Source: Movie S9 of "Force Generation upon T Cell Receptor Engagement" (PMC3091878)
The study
The authors bring a T cell, held in a micropipette, into contact with a model antigen-presenting cell: a 2.8 µm bead coated with antibodies against T cell surface receptors and mounted on a red blood cell that serves as a force sensor. They ask whether and how the T cell responds mechanically when those receptors are engaged. The cells are human primary CD4+ T cells.

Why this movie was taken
It is a check without micropipettes or force probe. T cells were gently mixed in suspension with beads coated with anti-CD3 (which binds the TCR/CD3 complex), put on poly-L-lysine coated coverslips and rapidly filmed at 37°C in 5% CO2. The caption says phase contrast, 40× oil objective. Single panel, no fluorescent marker, no drug treatment mentioned. The printed clock runs from 00:00 to 10:20, presumably min:s (format not stated), which would be about 2 s per frame. No scale bar; the 2.8 µm beads can serve as a size guide.

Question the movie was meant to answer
How do T cells that are not held by a pipette behave when they meet anti-CD3 beads, and do their shape and their contact with the beads change over time?

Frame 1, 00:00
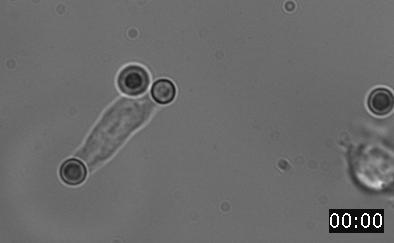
The system is a human primary CD4+ T cell meeting beads that imitate one feature of an antigen-presenting cell. Anti-CD3 on each bead binds and clusters the TCR/CD3 complex. In T cells generally, this triggers kinase signalling and a calcium rise, and the actin cortex is remodelled: actin polymerisation pushes the membrane outward, while myosin II and actin flow pull inward. On a flat activating surface this yields spreading and a synapse. On a small sphere, the cell must push around the bead or draw it in. With no pipette holding the cell, any deformation has to come from the cell itself, its adhesion to beads and the poly-L-lysine glass, or fluid drag.

Contact has already been made at clock zero, so the first response was missed. The T cell is stretched rather than round, roughly 12 µm long by 4 µm wide judged against an in-focus bead, with two beads at its broader end and one at the narrower end. Receptors are therefore probably engaged at both poles, and the cell may be extending toward or gripping each bead, though prior migratory polarity could also explain the shape. The beads still sit outside the cell outline, with no clear cup around them. A second, rounder cell lies at the field's edge, out of focus, with another bead nearby.

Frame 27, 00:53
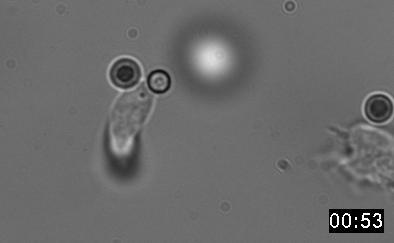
Anti-CD3 contact at the T cell's broad end is holding while the rest of the cell pivots around it. The two beads there keep their places against the membrane, whereas the opposite pole swings back and forth and repeatedly leaves the focal plane with its bead, returning to focus at 00:27. That pole is evidently not firmly stuck to the glass. The cell keeps nearly its starting length until about 00:35, so its later foreshortening, with the distal bead lost in blur, looks mostly like tilting; real contraction cannot be excluded. Cortical contraction or bending could drive the swing, but so could fluid drag. A small dark granule has become visible beside the two-bead contact, perhaps a vesicle, and no cup has formed.

The neighbouring cell changes more clearly: its compact outline gives way to a broader, ragged one with thin projections, probably actin-driven, although improving focus contributes. Its bead stays close to its edge, so receptor engagement there is plausible but unproven.

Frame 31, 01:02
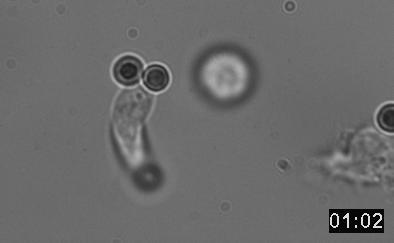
The T cell swings and apparently rolls while keeping hold of its beads, so the anti-CD3 contacts behave as firm attachments on a body that is itself loosely held. Its free pole sweeps toward the neighbouring cell and its bead becomes recognisable again, still attached. Recovering that length within 9 s supports tilting rather than contraction as the cause of the earlier foreshortening.

At the broad end, the smaller-looking bead shifts to nearly the focal height of its partner and closes up against it, while the nearby granule also changes focus. Axial rolling of the cell explains both most simply; traction drawing the beads together is possible. Neither bead is visibly cupped.

The neighbouring cell, still ragged, shifts in the same direction with its bead alongside, which strengthens the case for attachment. A loose rounded body, probably a floating cell, drifts that way too, so fluid flow likely drives at least part of the swing.

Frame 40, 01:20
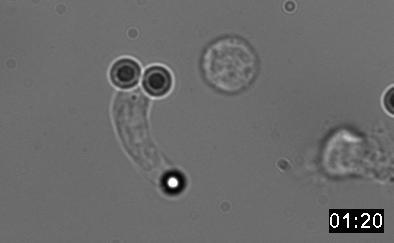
The T cell swings its free pole back near the focal plane, mostly between 01:08 and 01:14, without losing a bead, and settles into a curved cylinder bending toward its neighbour. Seen along its length it is again about 12 µm, so tilting rather than contraction accounts for most of the apparent shortening. The distal bead keeps changing focus, so this pole is still unanchored. A pale, granule-poor zone joins it to the cell body, perhaps actin-rich cortex gripping the bead, but no cup is resolved. The bend could reflect uneven cortical tension or drag on the bead.

At the broad end the two beads now sit at equal focal height and slightly farther apart, which favours rolling over traction drawing them together.

The neighbouring cell presents a rounded, defocused lobe in place of its ragged tip, through rotation or remodelling. A gap opens between its visible outline and its bead, so the earlier case for attachment weakens. The floating cell comes into focus, round and with no bead visible.

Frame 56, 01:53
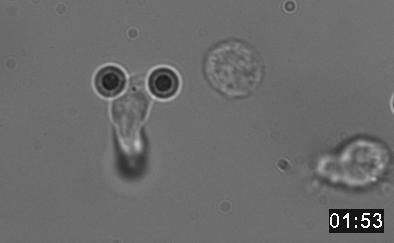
The T cell appears to push new membrane between the two beads at its broad end, the first change here that tilting does not easily explain. From about 01:31 the beads move steadily apart, from about 3.8 to nearly 7 µm between centres, while staying at similar focus. That revises my earlier reading of this separation as rolling. A pale, granule-poor protrusion now spans the gap, and the dark granule has advanced almost between the beads. Roughly 0.14 µm/s suits actin polymerisation at the cell front, with anti-CD3 contacts carrying the beads outward and slightly rearward, though cortical flow or limited rolling could contribute. No cup is resolved.

The other pole still swings through focus with its bead. At 01:26 and 01:43, both in focus, the granule-to-distal-bead distance is nearly equal, so the strong shortening by 01:53 is again mostly tilt.

The neighbouring cell now shows a blunt projection, while its nearby bead wanders inward and back out independently, making firm attachment unlikely.

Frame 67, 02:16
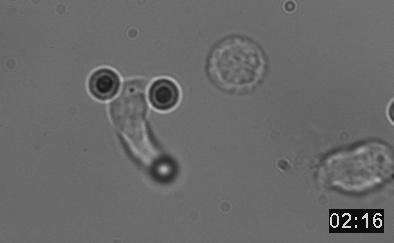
The T cell broadens its front between the two anti-CD3 beads instead of pushing it further ahead. The pale protrusion gains a smooth, rounded margin, while the bead centres separate slightly more, from about 6.8 to 7.6 µm. The bead on the neighbour's side then slips rearward, mostly after 02:08, passing from ahead of the dark granule to behind it, while its partner moves mainly outward. The distal pole ends swung toward that same side, opposite to what rigid turning of the whole cell would give, so local membrane spreading plus rearward cortical flow coupled to TCR/CD3 is the likelier cause. Limited rolling remains possible, and no cup is resolved.

The distal pole swings toward the neighbour, back, and out again, recovering its length with its bead, so again there is no sustained contraction. The floating cell barely moves meanwhile, which weakens my earlier case for fluid flow and favours active bending or passive wobbling, unless that cell has settled.

The neighbouring cell's blunt projection merges into a broader, oblong body, by reshaping or rotation.

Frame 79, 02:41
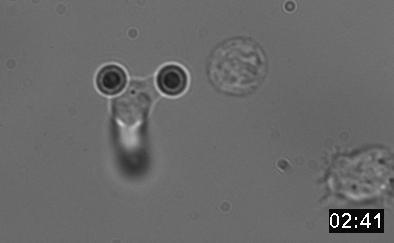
The T cell keeps its protrusion spanning the two anti-CD3 beads but now reshapes it rather than widening it further. Bead separation fluctuates and ends near its starting 7.6 µm, while the front margin flattens from convex to straight or slightly hollow. A clear web becomes visible running from the neighbour-side bead back to the cell's flank. The membrane is probably held taut between two firm adhesions, with actin-rich, granule-free cytoplasm excluding the rounded, granular cell body behind. No cup is resolved.

Both beads end ahead of the dark granule, the neighbour-side one having gained about 2 µm on it. This reverses its earlier slip, so my suggestion of rearward cortical flow loses support as a sustained process; local protrusion, granule retreat or partial rolling are alternatives.

The distal pole swings away from the neighbour and tilts steeply, looking shortest at 02:29, then partly recovers, so lasting contraction is still not shown.

The neighbouring cell bristles with thin, probably actin-based projections, partly revealed by focus, while its bead leaves the field.

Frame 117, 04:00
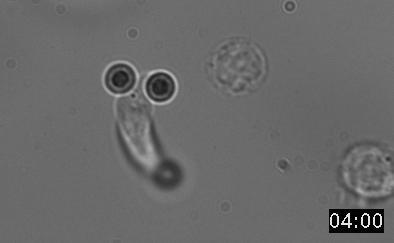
The T cell holds one bead of its front pair almost still and carries the other around it on a mobile, granule-free protrusion. The neighbour-side bead rides forward on this protrusion by 02:54, rises out of focus across its partner by 03:08, and lies beyond it at 03:20 to 03:33. It then swings back, ahead of the cell at 03:47 on a tapering stalk and beside its partner again by 04:00, about 5.2 µm away. This corrects my picture of a web held taut between two firm adhesions: only one bead behaves as a pivot, perhaps stuck to the glass.

Axial rolling probably contributes, since the granule disappears and returns, but the reshaped front suggests that actin-driven protrusion and bending also act. Neither bead is visibly engulfed.

The distal pole drops to the focal plane at 03:20, showing a cell still about 11 µm long, then lifts and curves, so again there is no lasting contraction. The neighbouring cell rounds up and loses most visible projections, partly through focus.

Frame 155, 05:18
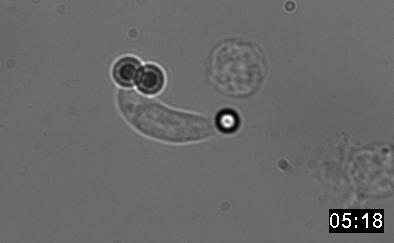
The T cell now bends into a C while its granule-free front retracts from between the anti-CD3 beads. The bead centres draw from 5.2 to about 3.9 µm by 04:39, loosen slightly, then close to about 2.9 µm by 05:18, one bead diameter, so the beads are probably touching. The dark granule falls about 1.3 µm further behind them by 04:39 before fading. Protrusion has probably given way to cortical retraction, with partial rolling an alternative. The pivot bead also shifts about 1.3 µm, so it is less firmly anchored than I suggested.

The distal pole swings nearly 40° toward the round cell, its bead still attached and crossing focus. From 04:27, largely in focus, the cell body lengthens along its curve from about 11 to 14 µm. Active extension and uneven cortical tension could explain this, though residual tilt contributes. The round cell stays put, arguing against strong flow. No bead is engulfed.

The ragged neighbour at the field's edge regrows thin projections by 04:12 and spreads a broad, lacy margin by 05:18, probably actin-driven.

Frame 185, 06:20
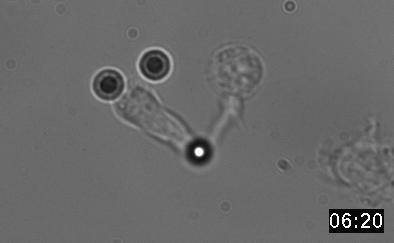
The round cell, until now apparently passive, sends a slender process to the T cell's distal bead, so one anti-CD3 bead now seems to bridge two cells. A small nub faces that bead by 05:39, and the bead swings to this cell's edge at 05:43-05:49. A short stalk is visible by 06:10, and by 06:20 it spans about 6 µm. TCR/CD3 on this cell could have caught the bead, but its identity and firm contact are unproven. The early nub, broad base and side spur suggest actin-driven protrusion; because the bead moves about 3 µm away after 06:10, pulling probably helps stretch the stalk.

The T cell's front beads separate again, from about 3 to 6.4 µm after 05:39, so the earlier retraction was reversible. Little new protrusion fills the gap, and the neighbour-side bead may retain only a faint membrane link. Renewed membrane movement or rolling could part them. Meanwhile the C-shaped body straightens, its distal pole becoming a tapered, granule-poor cylinder. Neither bead is visibly engulfed.

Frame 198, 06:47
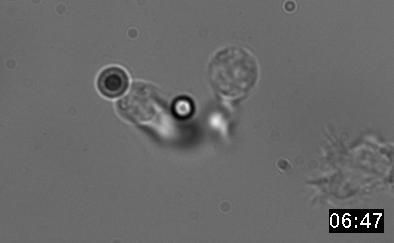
The T cell swings its neighbour-side anti-CD3 bead from the front to its flank, and a clear membrane web now spans from that bead to the pivot bead. This corrects my doubt about a faint link: the attachment looks substantial. Bead separation rises from 6.4 to about 9.5 µm. The bead travels about 3 µm between 06:29 and 06:33 and again by 06:37, near 0.75 µm/s, quicker than typical retrograde actin flow, so contraction, elastic recoil or swinging of the protrusion is likelier. A small granule near the pivot bead barely moves, arguing against whole-cell rolling. The bead goes forward again by 06:43, then back and out of focus. It is not visibly engulfed.

After 06:33 the distal pole leaves the focal plane with its bead, so its shortening is mostly tilt. The round cell's stalk bends and defocuses too, suggesting mechanical coupling, but its bulbous tip then lies about 3-4 µm from the bead's centre, so it may have let go.

The ragged neighbour bristles with more thin, probably actin-based spikes, partly revealed by focus.

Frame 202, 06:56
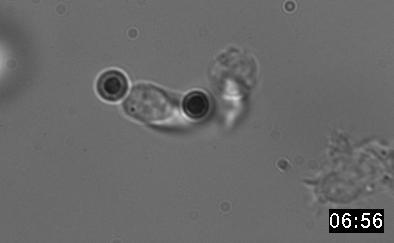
The T cell pivots about its front bead and brings its other visible anti-CD3 bead down to nearly the same focal height, without letting go. That bead moves outward along with its clear membrane web and crosses focus around 06:54, which carries it over the blurred far pole. Bead separation grows from about 9.4 to 11.3 µm, so levelling of a tilted cell could explain it without new protrusion. The small granule beside the pivot bead shifts the same way, supporting whole-body turning with some rolling. The distal pole stays blurred as it swings toward the round cell. Neither bead is visibly cupped.

The round cell now loses its smooth outline while staying in place: its bright stalk straightens by 06:49, then broadens and overlaps the cell body by 06:56. It may be reshaping its cortex at the stalk base, or being tilted by a pull; contact remains unproven. A large defocused object drifts in late, so flow may contribute.

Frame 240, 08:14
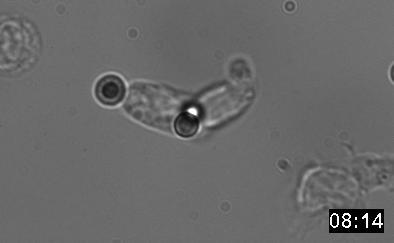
The round cell, probably another T cell, is now bound to the bead at the first T cell's far end and draws its own body toward it. Its outline first recovers a smooth oval by 07:22, with only a blurred gap to the bead. By 07:39 a stalk closes that gap, so it either kept or regained its hold, and my suggestion that it had let go no longer stands. By 08:14 the rounded body has become a broad cylinder of about 8 µm ending in a small trailing knob. The bead hardly moves meanwhile, which favours cytoplasm flowing into the stalk, perhaps squeezed forward by rear myosin contraction, though tilting surely contributes to such a quick change.

Two beads are separately visible at the junction from 08:02. The bead carried back from the front has evidently joined the far-pole bead, for two shadows lie one above the other by 07:16; which is which is now uncertain. The first T cell returns to about 9 µm as it levels, keeping its pivot bead. No engulfment is resolved.

Another round cell settles at the opposite edge by 07:10 and stays round, with no bead in view. The ragged neighbour presents a smooth, curved lobe in place of many spikes, by spreading or focus change.

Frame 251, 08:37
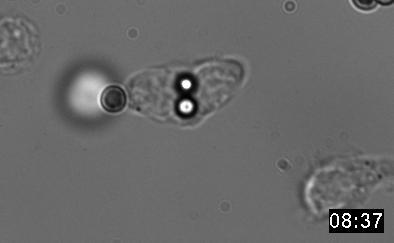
The two cells close up around the shared beads and straighten from a V into one spindle about 15 µm long. The notch at their junction fills gradually, until a smooth margin runs past both beads on either side. This suggests both cells are spreading membrane over anti-CD3, probably by actin polymerisation, though overlap in projection could imitate it. The beads are therefore sandwiched, but not demonstrably engulfed.

The second cell takes its trailing knob into its rounded end by about 08:29-08:33, becoming shorter and slightly broader, from roughly 4.5 to 5 µm wide. That fits rear retraction and cortical rounding, helped by levelling.

The junction beads shift 2-3.5 µm sideways and unstack to lie side by side at similar height, so rolling contributes. The pivot bead also moves about 1 µm and changes height, mostly after 08:33, while debris on the glass stays in focus; it is not rigidly anchored. Unattached objects drift through, so flow may assist the straightening.

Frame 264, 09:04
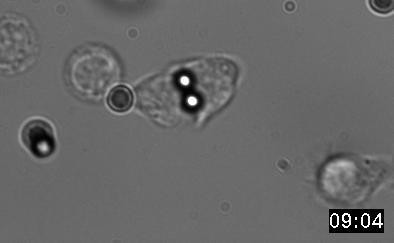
A third, rounded cell sinks onto the first T cell's pivot bead, so the large blur beside it was a cell, not debris. It comes into focus by 08:56 with its edge against the bead, but stays round. Its TCR/CD3 may be within reach, yet there is no visible response.

The first T cell remodels its blunt front into a straight-sided taper ending on that bead. From 08:45 to 09:00 a dark granule moves rearward by about 2 µm while the pivot and junction beads keep nearly the same spacing. That rate, about 0.14 µm/s, lies within the range of actin flow measured in T cell synapses on anti-CD3 (mean 0.09, up to 0.36 µm/s; PMC2912367), though the granule's later fading allows rolling.

The junction beads turn about 20° together, and the smooth margin on one side breaks into a notch and pointed projection. The two-cell spindle shortens roughly 10%, so the membrane covering was not stable; contraction or tilting could explain both. Engulfment remains unproven.

The ragged neighbour pulls in its broad front and rounds up ahead of a narrow tail, probably by cortical contraction, with some lifting.

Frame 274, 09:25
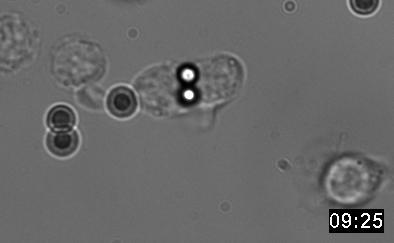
The third cell, probably another T cell, now answers the shared anti-CD3 bead by pushing out a clear, granule-free lobe. It stays round until about 09:10, shows a crease facing the bead at 09:14, then a small nub by 09:18 that broadens to reach the bead's edge by 09:25. That is roughly 20 s after its apparent contact at 08:56, a delay compatible with TCR signalling before actin-driven protrusion. Its body meanwhile backs about 2 µm away from the nearly stationary bead, as pushing against it would produce; drift or rotation exposing an existing lobe remains possible.

The first T cell loses its taper and rounds up against this bead, so that shape was transient. Both joined cells round up on either side of the junction beads, leaving a waist; neither bead is demonstrably engulfed. The earlier pointed projection disappears by 09:10, and a thin, clear flap emerges nearby from 09:14, probably renewed actin protrusion.

A free bead pair turns over without any visible cell attached, so the junction beads' further rotation need not be active.

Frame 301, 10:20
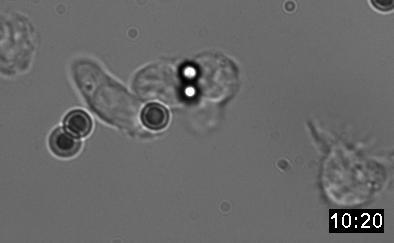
The third cell, probably a T cell, goes from reaching for the anti-CD3 bead to committing its whole body to it. Its clear lobe narrows into a stalk touching the bead by 09:43. The round body then empties into this link, becoming a bent cylinder by 10:02 and a straight one, about 13 by 5 µm, by 10:20. This continuous sequence makes drift or rotation an unlikely source of the earlier lobe. Actin probably builds the protrusion, with rear myosin contraction driving cytoplasm forward.

The bead is displaced by about 4.6 µm in the direction the cell extends, faster after 10:02, as a ragged membrane fringe advances past it. That suggests pushing and partial wrapping, though the first T cell could also pull. Engulfment is unproven. The free bead pair comes to lie against this cell's flank, without a visible local response.

The first T cell now meets the shared bead at its flank, its end rounded. Beside the junction, the thin flap disappears and returns as a broader lobe, suggesting ruffling, though focus varies. The ragged neighbour spreads lacy projections, then shows a tapering spike.

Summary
Anti-CD3 beads engage TCR/CD3, which in T cells generally triggers signalling and actin remodelling. Here the likely outputs are granule-free protrusions, cortical contraction and bending, although actin, myosin and calcium were not imaged in this movie. The first T cell was already elongated at 00:00, about 12 µm long, with beads at both poles. It pushed membrane between its front beads (01:31-01:53), carried one around the other (02:54-04:00), then partly retracted and bent into a C (05:18). It later carried one front bead to its far pole (06:29-07:16). Much of its apparent shortening was tilt. A second, round cell sent out a stalk toward the distal bead (05:39-06:20), possibly lost contact, and was bound by 08:14 as a broad cylinder. The pair straightened into a spindle by 08:37, then rounded up on either side of the two junction beads (09:25-10:20). A third cell settled against the remaining bead (08:56), extended a lobe (09:14-09:25), and poured its body into it, becoming a cylinder about 13 µm long by 10:20.

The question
The movie answers partly. Without pipettes, cells near beads change shape within tens of seconds: they protrude, elongate, bend, partly retract and round up. Contacts are long-lived but mobile, since beads separate, pivot and become shared between cells. The clearest sequence is the third cell, from round (08:56) to lobe (09:25) to cylinder (10:20); the second cell supports it (05:39-08:14), having stayed round for over four minutes before the bead approached, and 01:53 shows protrusion between beads. The first cell's initial response was missed. Tilt, rolling and flow confound lengths, forces are not measured, and no uncoated beads are shown, so this movie alone does not demonstrate dependence on CD3. The study's pipette movies point that way: an anti-CD3 bead draws a long, LifeAct-rich protrusion (Movie S6), whereas the cell touching an anti-CD18 bead stays round (Movie S7), though each shows one cell. Engulfment was never resolved here.

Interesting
1. Round cells become cylinders aimed at a bead. The third cell protruded about 20 s after apparent contact, then its cytoplasm followed. This could be a TCR-triggered polarity switch, with the rear squeezing the body forward. I am fairly confident of the shape sequence, but not of the cause. Test: calcium and F-actin imaging in unheld cells, control-antibody beads, Arp2/3 and myosin II inhibitors.

2. T cells can share a bead, as at the junction (08:14-10:20) and probably at the last bead (10:20). They might compete mechanically for one target, or influence each other's signalling. Apparent sharing is likely; tension between the cells is uncertain. Test: 3D membrane imaging with two dyes, and cutting one cell's link by laser to look for bead recoil.

3. The first cell holds beads at both poles, yet its granule-free protrusion forms mainly at one (01:53-04:00), and a front bead later joins the one at the far pole (07:16). Competing contacts may be resolved into one dominant front. This is speculative, because the distal pole was often out of focus. Test: optical-tweezer placement of beads at chosen poles while tracking F-actin and the centrosome.

